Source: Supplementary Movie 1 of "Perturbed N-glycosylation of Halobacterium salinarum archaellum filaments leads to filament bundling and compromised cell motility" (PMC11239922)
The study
The authors examine how the N-linked sugar chain on archaellins, the building blocks of the rotating swimming filament (archaellum), contributes to filament structure and cell motility in the salt-loving archaeon Halobacterium salinarum. They compare a parent strain, which makes a four-sugar chain, with two deletion strains that make shorter chains.

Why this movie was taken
To follow individual cells in liquid medium. Three panels side by side, labelled: Parent (left, full four-sugar chain), Δagl27 (middle, lacks the fourth sugar), Δagl26 (right, lacks the third and fourth sugars). Bright-field imaging, 100× objective, no fluorescent marker; cells were diluted two-fold in basal salt solution in a multiwell plate. Filaments are not labelled. Recorded at 12.5 frames per second, 350 frames (about 28 s). Scale bars 5 µm. Black arrowheads in the middle and right panels were added by the authors to mark cells left out of the tracking measurements.

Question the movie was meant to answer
How do cells of each strain move, and how do they behave relative to neighbouring cells?

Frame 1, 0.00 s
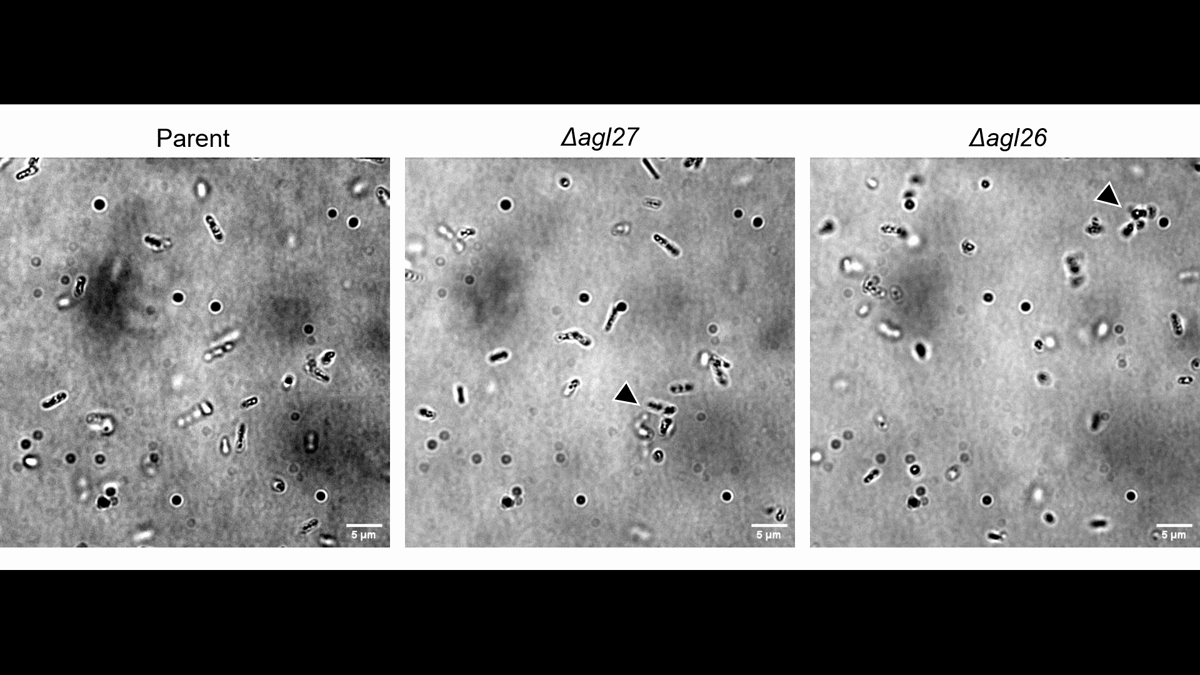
Halobacterium salinarum swims by rotating archaella, helical filaments of archaellin subunits driven by an ATP-powered motor at the cell pole. From other work, clockwise and counterclockwise rotation push or pull the rod, so cells run and reverse without turning around, usually at only a few micrometres per second. Each archaellin carries N-linked sugars. In this species the chain includes sulfated, acidic sugars that coat the filament with negative charge, and it also decorates the S-layer glycoprotein, so truncation could alter the cell surface as well. The experiment asks whether shortening the chain from four sugars to three (Δagl27) or two (Δagl26) weakens propulsion, makes filaments or cells stick together, or both.

At the start, all three strains are mostly dispersed, single rods a few micrometres long, in varied orientations and at different depths. Some Δagl26 cells look shorter or rounder, though tilted rods would look the same. Granular interiors may reflect gas vesicles or other inclusions. Arrowheads mark small cell groups in both mutants. Parent cells also lie side by side in places, so proximity alone does not prove adhesion. The dark round spots recurring at matching positions in every panel are optical artefacts, not cells. Filaments are invisible here, and one frame cannot reveal swimming; the coming displacements must separate propulsion from Brownian drift.

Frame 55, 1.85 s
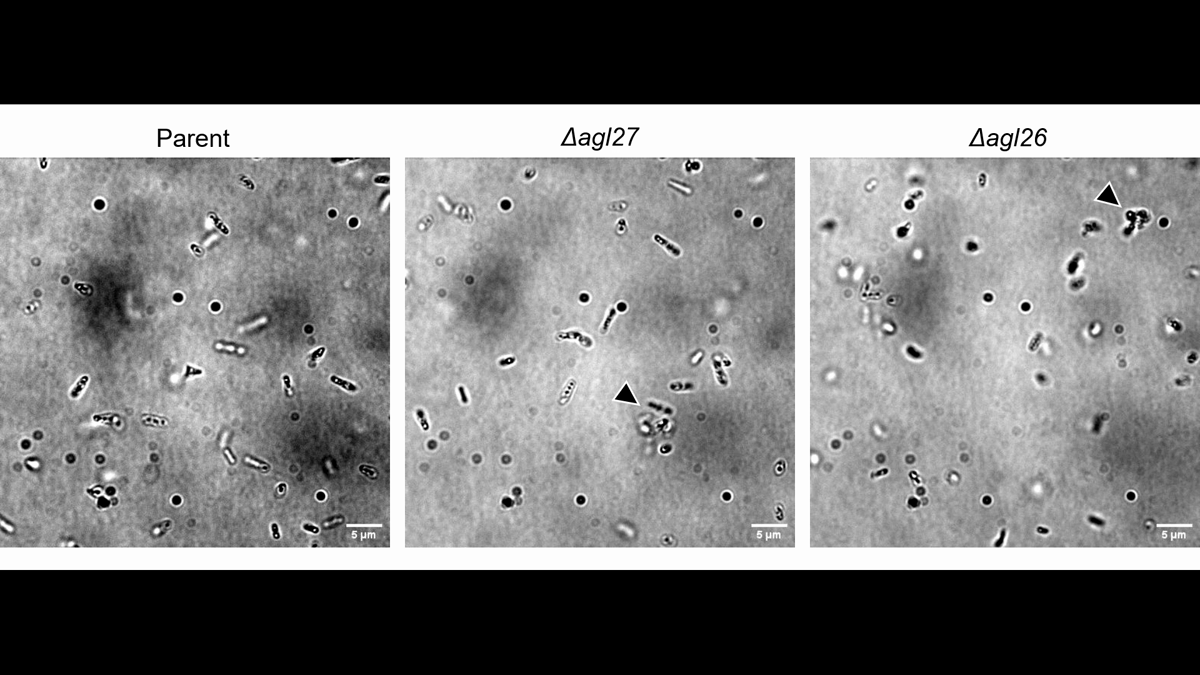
Parent cells are swimming. Rods that were intact neighbours at the start travel about 4-5 µm in 1.85 s, roughly 2-3 µm/s, further than Brownian motion should usually carry cells this size. They also head in different directions, which argues against bulk flow, so rotating archaella are the likely drive. One rod advances steadily while its long axis swings, and others come into or leave focus, as expected for swimming in three dimensions.

Parent cells also separate after close contact: a beaded rod and a triangular-looking neighbour that overlapped at the start part in different directions, so that contact was not durable adhesion.

Many Δagl27 cells stay within about 1 µm, but three near the upper edge of the field each cover about 4.5-5 µm on different headings, about 2.5 µm/s, so this strain can still propel itself at near parent speed. Most Δagl26 cells mainly jiggle or tilt in place. The arrowed groups in both mutants shift internally without dispersing. Weak thrust, filament tangling or surface sticking could each explain this, and under two seconds cannot distinguish them.

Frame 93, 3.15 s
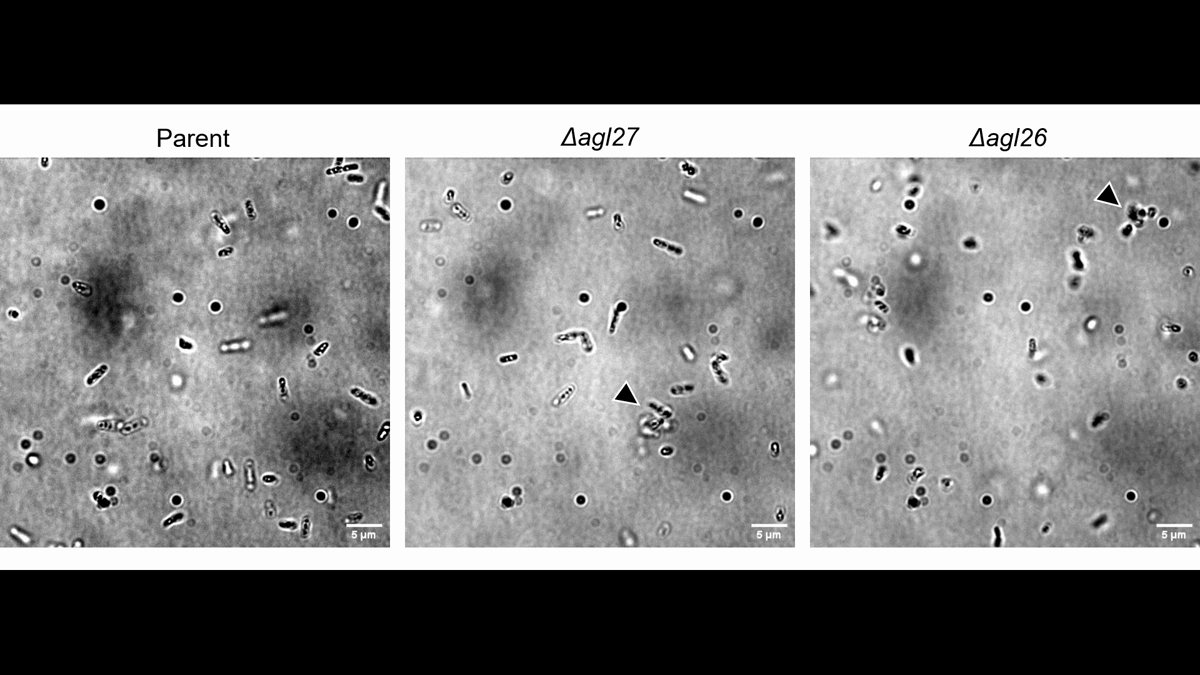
Parent cells keep generating directed thrust. Several rods cover another 3-4 µm in 1.3 s, about 2.5-3 µm/s on separate headings, with no clear reversals. Their bodies swing as they advance. The triangular-looking cell changes outline repeatedly while moving away from its former partner, probably because an irregular or flattened body is turning; from other work, the body counter-rotates against the archaellum. The beaded rod swims up to another rod and lies end to end with it for the last half second or so, too briefly to distinguish contact from overlap at different depths.

In Δagl27, at least two rods near the upper edge travel roughly 3 µm, strengthening the case that three sugars can support a working archaellum. A bent pair and the arrowed group remain together. Most Δagl26 cells still tilt or rock locally, and the arrowed group rearranges slightly without dispersing. This persistence fits adhesion or filament entanglement, but the invisible filaments leave weak thrust and surface attachment possible.

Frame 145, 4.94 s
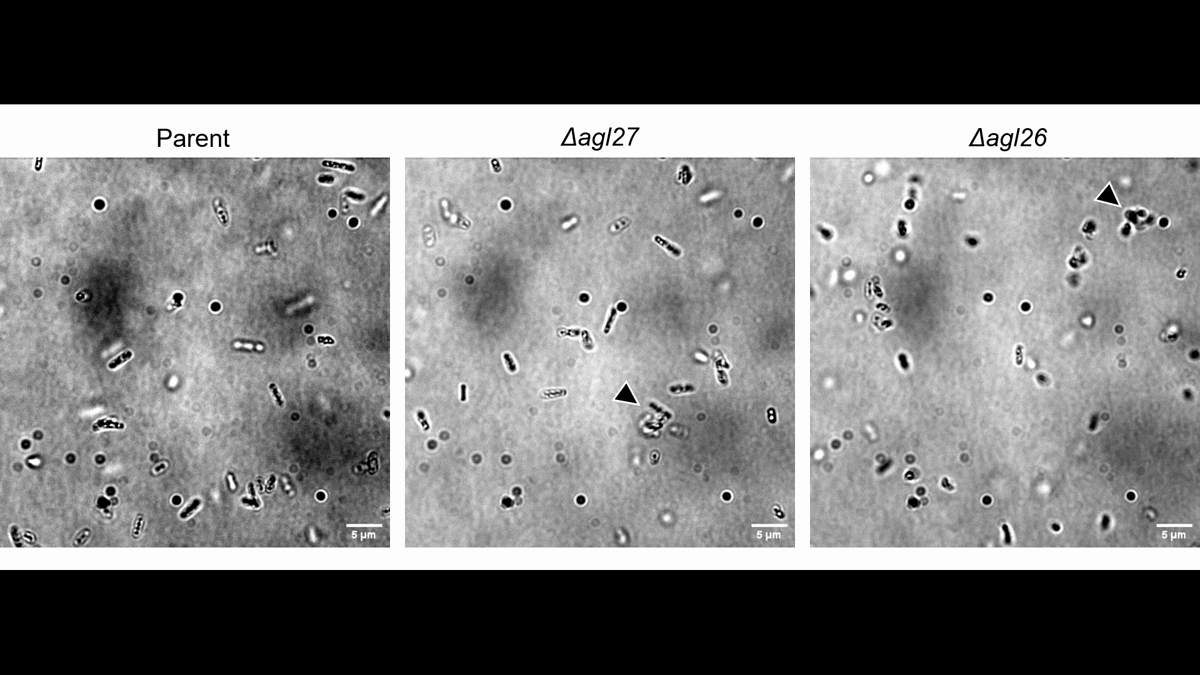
Parent cells still swim under archaellar thrust. The triangular cell covers about 6 µm in 1.8 s, roughly 3 µm/s, flipping its outline throughout, as a rolling, irregular body would. The two rods that lay end to end slide past one another until they overlap almost completely by about 4.3 s, and stay superposed. Such free sliding argues against a fixed end-to-end bond; they may be passing at different depths, or now be in side-by-side contact.

In Δagl27, one rod near the upper edge swims about 3.5 µm, and an isolated short rod elsewhere swims nearly 5 µm lengthwise, about 2.7 µm/s, so some three-sugar cells match the parent. Several others swing through large angles while moving 1-2 µm or less. Rotational Brownian motion could do this in short rods, as could a motor turning a body held by its filament. The bent pair and arrowed group hold together.

Most Δagl26 cells still only rock or drift by 1-2 µm, and their groups rearrange without shedding members. That increasingly favours lasting attachments within groups, but does not explain why isolated cells also stay put.

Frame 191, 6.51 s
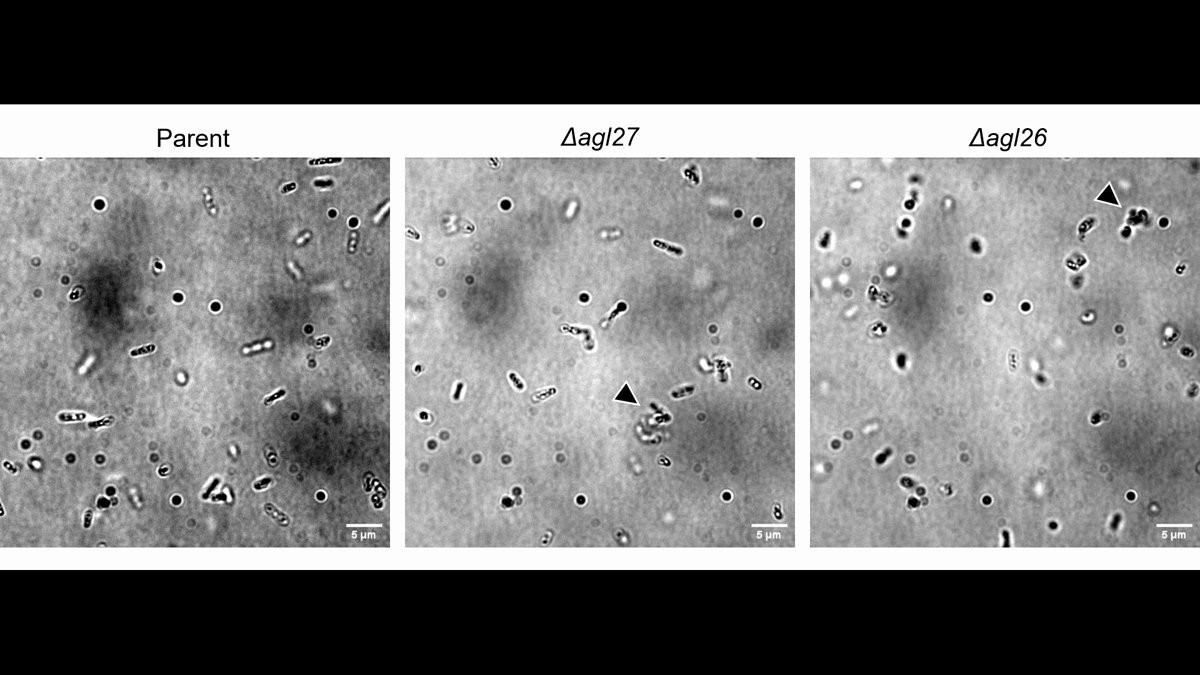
Contact between parent cells is still reversible. The superposed pair slides apart lengthwise until the rods overlap only near their ends, arguing against a fixed bond. In the lower crowd, a beaded rod crosses a neighbour and swims away, while three other rods converge and touch by 6.5 s. Whether that contact lasts will be telling. The triangular cell keeps up about 3.5 µm/s. Another parent rod turns steadily through roughly 90° with almost no displacement, more than Brownian rotation would usually give, so its motor may be turning a held or poorly propelled body. Turning in place is therefore not specific to the mutants.

In Δagl27, one isolated rod swims about 5 µm, near 3 µm/s, and another about half that. Three sugars can thus support parent-like propulsion, while the bent pair and arrowed group stay together.

Most Δagl26 cells shift about 1.5 µm or less, and the arrowed group rearranges without losing members. Persistent cohesion and poor swimming thus coexist, but neither is shown to cause the other.

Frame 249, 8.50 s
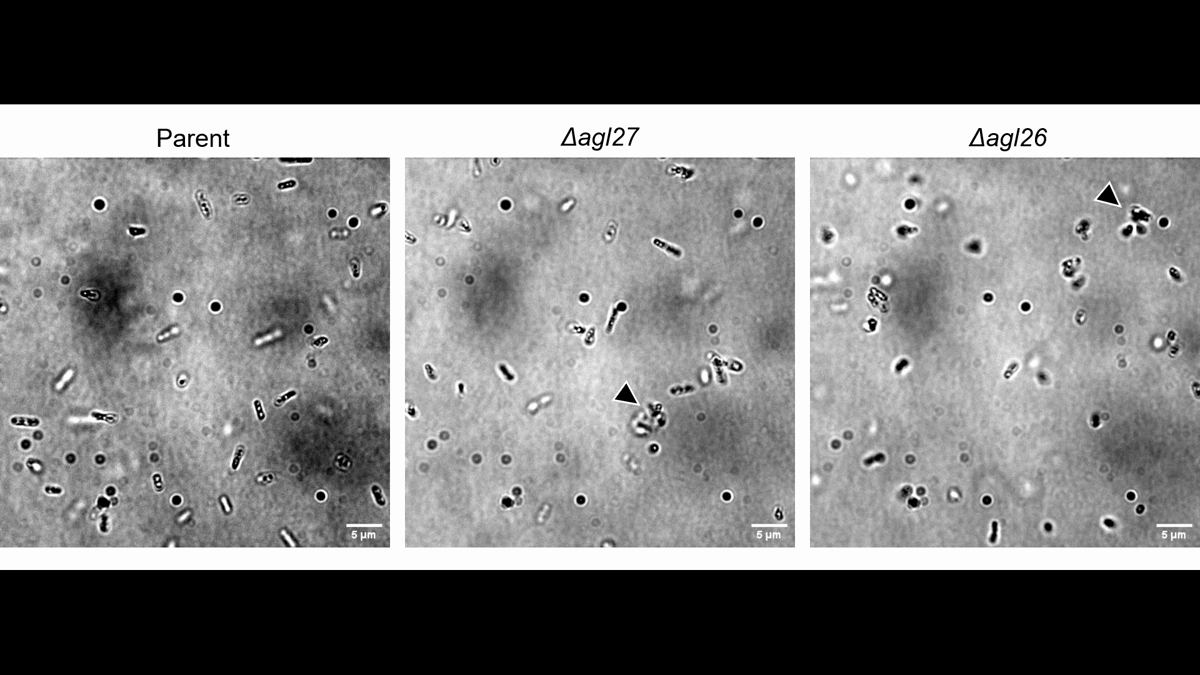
Parent cells again break contact under their own thrust. The three rods touching at 6.5 s part within about a second, and one then covers most of its roughly 5-6 µm path. One rod of the superposed pair swims off lengthwise at about 3.5 µm/s, while the other stays put. Its departure exposes an out-of-focus rod beside the one left behind, so part of the earlier "pair" was cells crossing at different depths, and it is weaker evidence about contact than I suggested. The triangular cell holds about 3 µm/s. Another parent cell flips through several orientations while shifting only about 2 µm, so rotation and net progress can be uncoupled here too.

In Δagl27, a lone rod moves 3-4 µm into a small, unarrowed cluster and ends against it, possibly the start of adhesion if it stays. The bent pair and arrowed group persist.

Most Δagl26 cells still tilt within about 2 µm, and their arrowed group stays together. Unlike the parent trio, these mutant groups have not dispersed so far.

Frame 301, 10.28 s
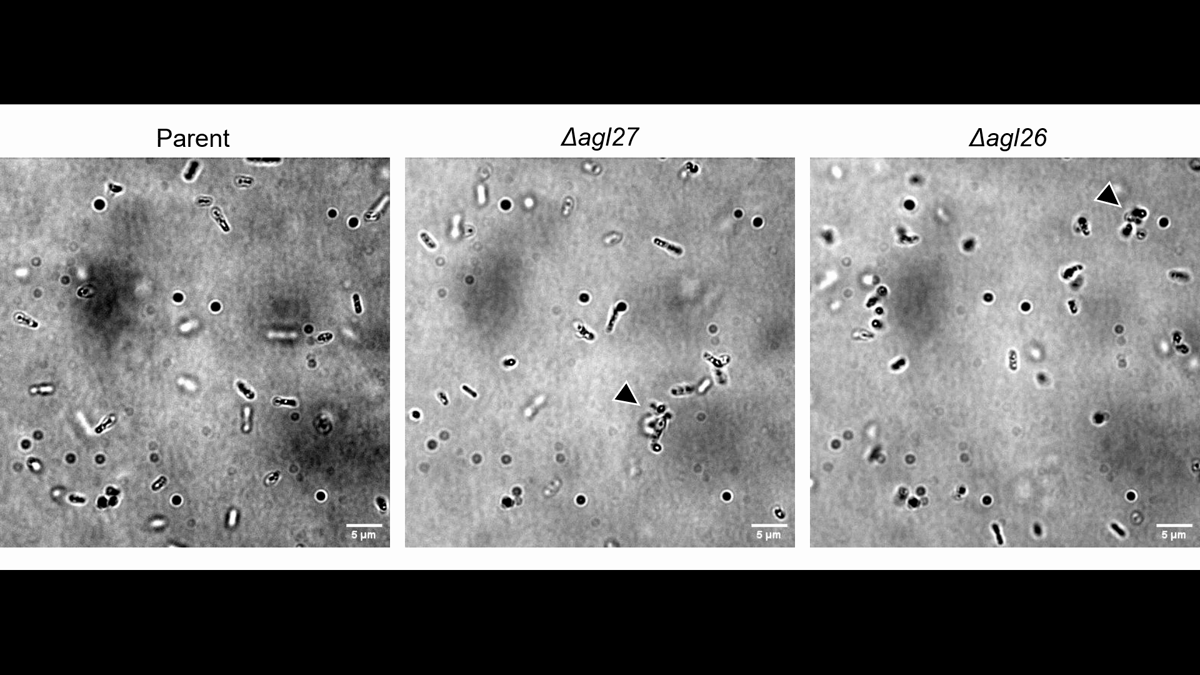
Parent cells meet and part under their own thrust. Near the top, two beaded rods swim toward each other, one at about 3 µm/s, touch end to end around 9.7 s, and show a narrow gap by 10.3 s. The triangular cell holds about 3.5 µm/s. Another parent cell alternates between elongated and round outlines within about 1 µm, probably as motor torque swings it toward end-on while its position is held. The rod left behind by the departing swimmer and its blurred neighbour now swing into a V about their adjoining ends. That looks hinge-like, so chance crossing at different depths is less certain than I suggested, and parent cells may sometimes attach.

In Δagl27, two free rods each cover about 4 µm, while the bent pair and clusters persist. The arrowed group stretches until it meets a small round cell just beyond it.

Most Δagl26 singles move under 2 µm. One unarrowed cluster opens into a looser chain without clearly dispersing, consistent with flexible links, though filament tethers remain a guess.

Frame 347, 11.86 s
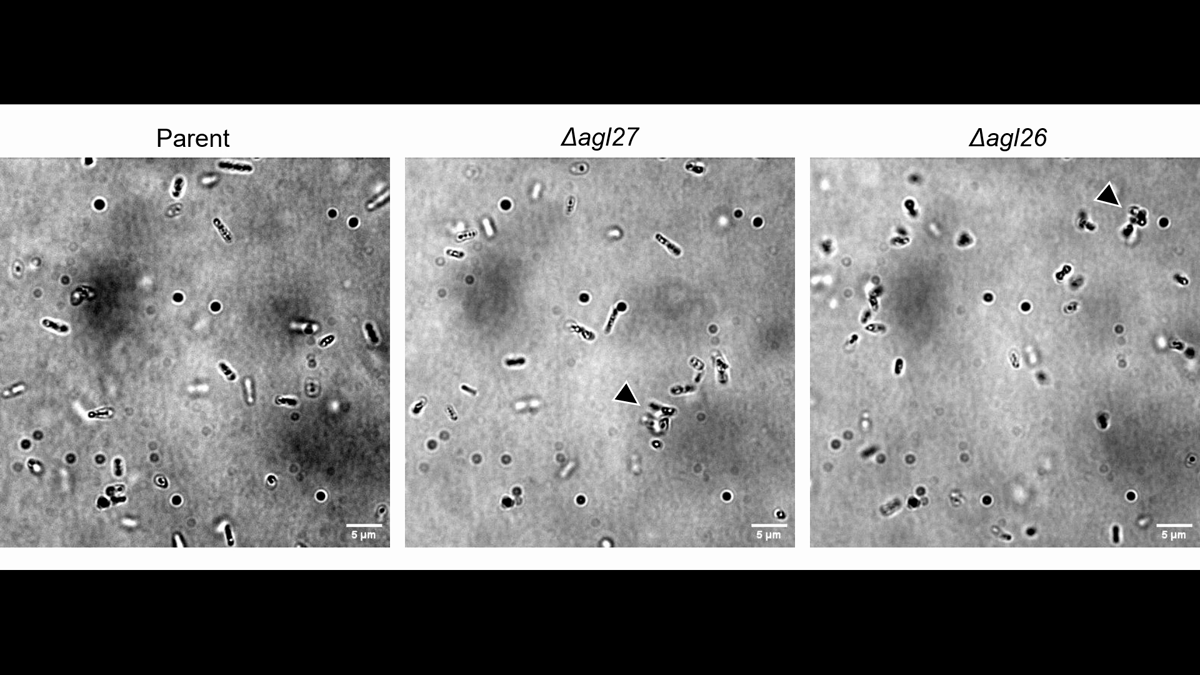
Parent cells turn contacts into brief encounters because each keeps its own thrust. Of the two beaded rods that met end to end, the shorter moves away by about 4.5 µm, skirting a third rod without joining it. Lower down, an in-focus rod meets a blurred one, then swims clear within about a second, although their different depths make real contact uncertain. The triangular cell reaches the field edge at roughly 3.5 µm/s. The V-shaped pair remains joined at its ends, so some parent cells may attach, although its arms also lie at different depths.

In Δagl27, two free rods cover about 4-5 µm and close in on a third that is drifting into focus; whether they stick will be informative. The arrowed group draws back together after stretching, as flexible links would allow, and the bent pair persists.

Most Δagl26 cells rotate or tilt while shifting under 1.5 µm. One rod swings from compact to lengthwise and moves about 2 µm, so local turning continues without sustained travel. A small cell at the edge of the arrowed group moves outward until its centre lies about 2 µm from its nearest neighbour, and fades out of focus, so even here an association can loosen. The rest of the group holds together.

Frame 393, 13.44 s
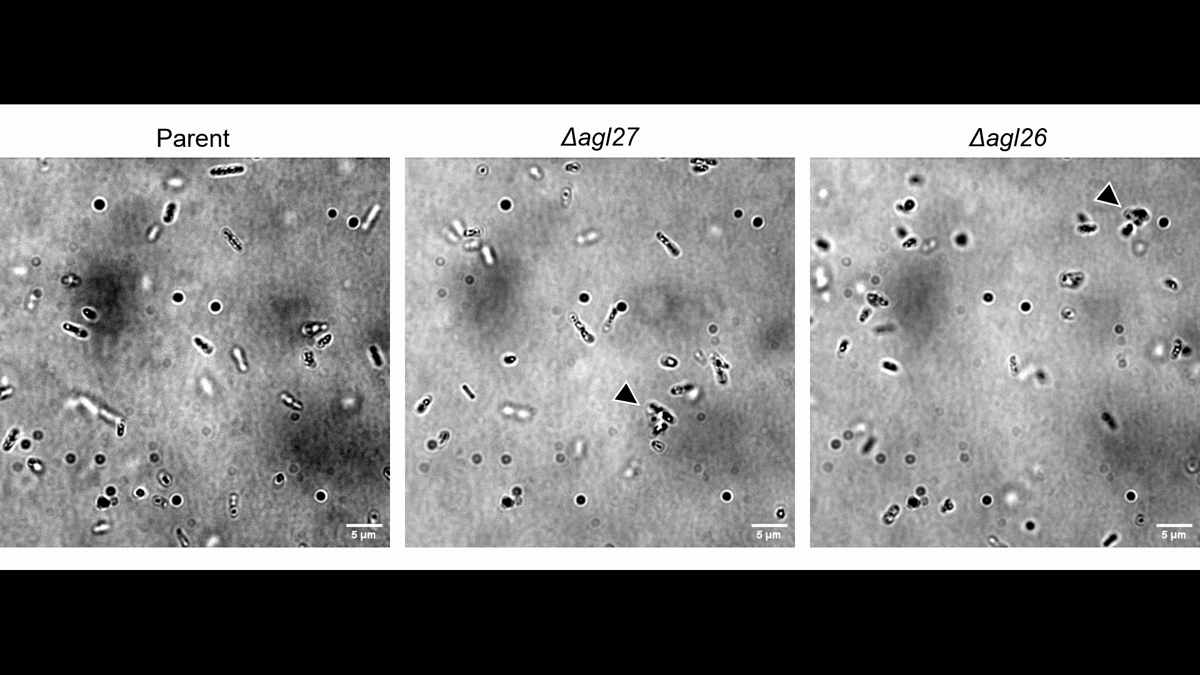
Parent cells continue to trade contacts as each swims under its own thrust. The overlapping pair in the upper left of the crowd comes apart, and one member drifts about 2-3 µm toward another rod. The V-shaped pair opens a visible gap from about 12.3 s, which stays about 1 µm wide as the two rods line up, so their hinge was not a fixed joint. A blurred third cell closes in on one end of this line, and a small rod swims lengthwise about 5-6 µm, near 3.5 µm/s, to reach the other end at about 13.2 s. The line spans different focal depths, so contact remains uncertain; its persistence will be the test.

In Δagl27, one rod leaves an unarrowed cluster and ends about 4 µm away, suggesting that some associations are reversible here too. Another slides about 4 µm past its neighbours without being caught. The arrowed group stays compact.

Most Δagl26 singles turn or tilt while shifting 1-2 µm. Two neighbours now overlap. The small cell that left the arrowed group hovers out of focus about 3 µm away while the core holds, so the strain's poor net travel persists.

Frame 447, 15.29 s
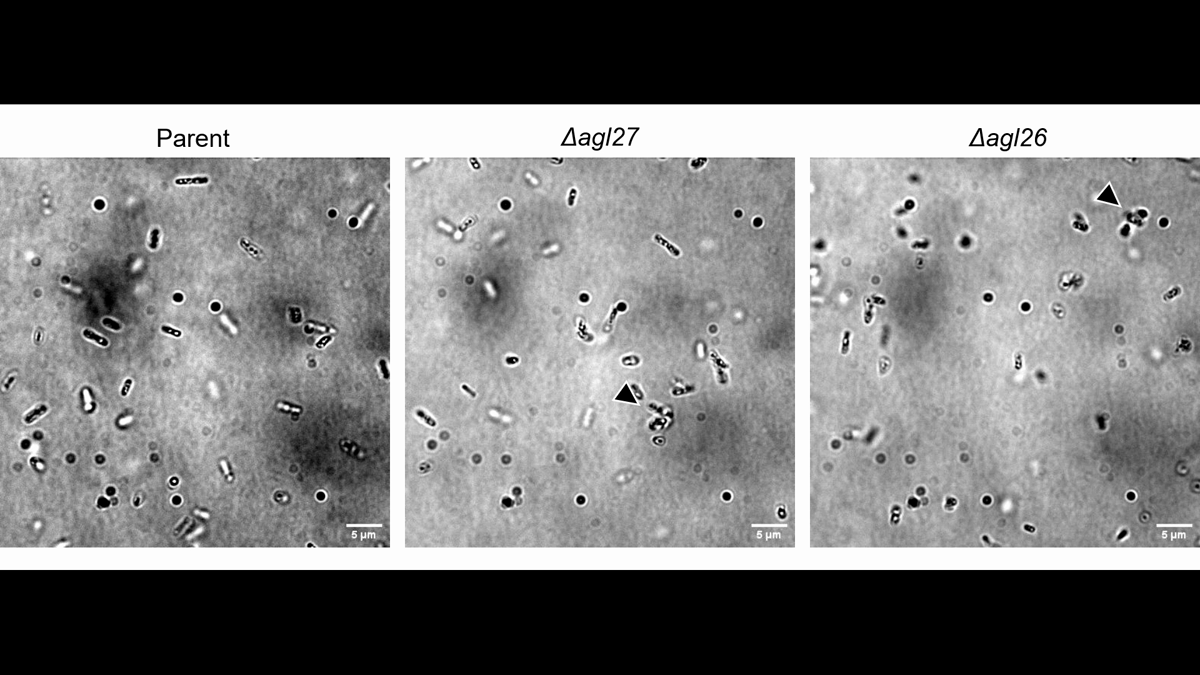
Parent cells keep swimming out of their encounters. The end-to-end line breaks up within about half a second: the small rod crosses its blurred neighbour, then pulls clear lengthwise at about 3 µm/s, so that line was mostly a transient meeting. The former V-shaped pair separates for good, its two rods ending several micrometres apart with one turned end-on, so their hinge was not lasting adhesion. One of them instead forms a new chevron with the blurred third cell, and these two fold until they overlap by about 15 s. Two other parent rods align side by side and move about 3 µm together; coupled filaments or merely parallel swimming could explain this.

In Δagl27, one rod leaves the cluster near the upper edge and travels roughly 4-5 µm, while another swims lengthwise a similar distance. A small cell also appears to peel away from the arrowed group, suggesting that even this association may be partly reversible, unless it was only passing at another depth. The bent pair remains.

Most Δagl26 cells still pivot within about 1-2 µm, and their arrowed group rearranges without dispersing. So far the spread of their displacements grows only as the square root of time, as for freely diffusing rods, so missing thrust fits most singles better than tethering.

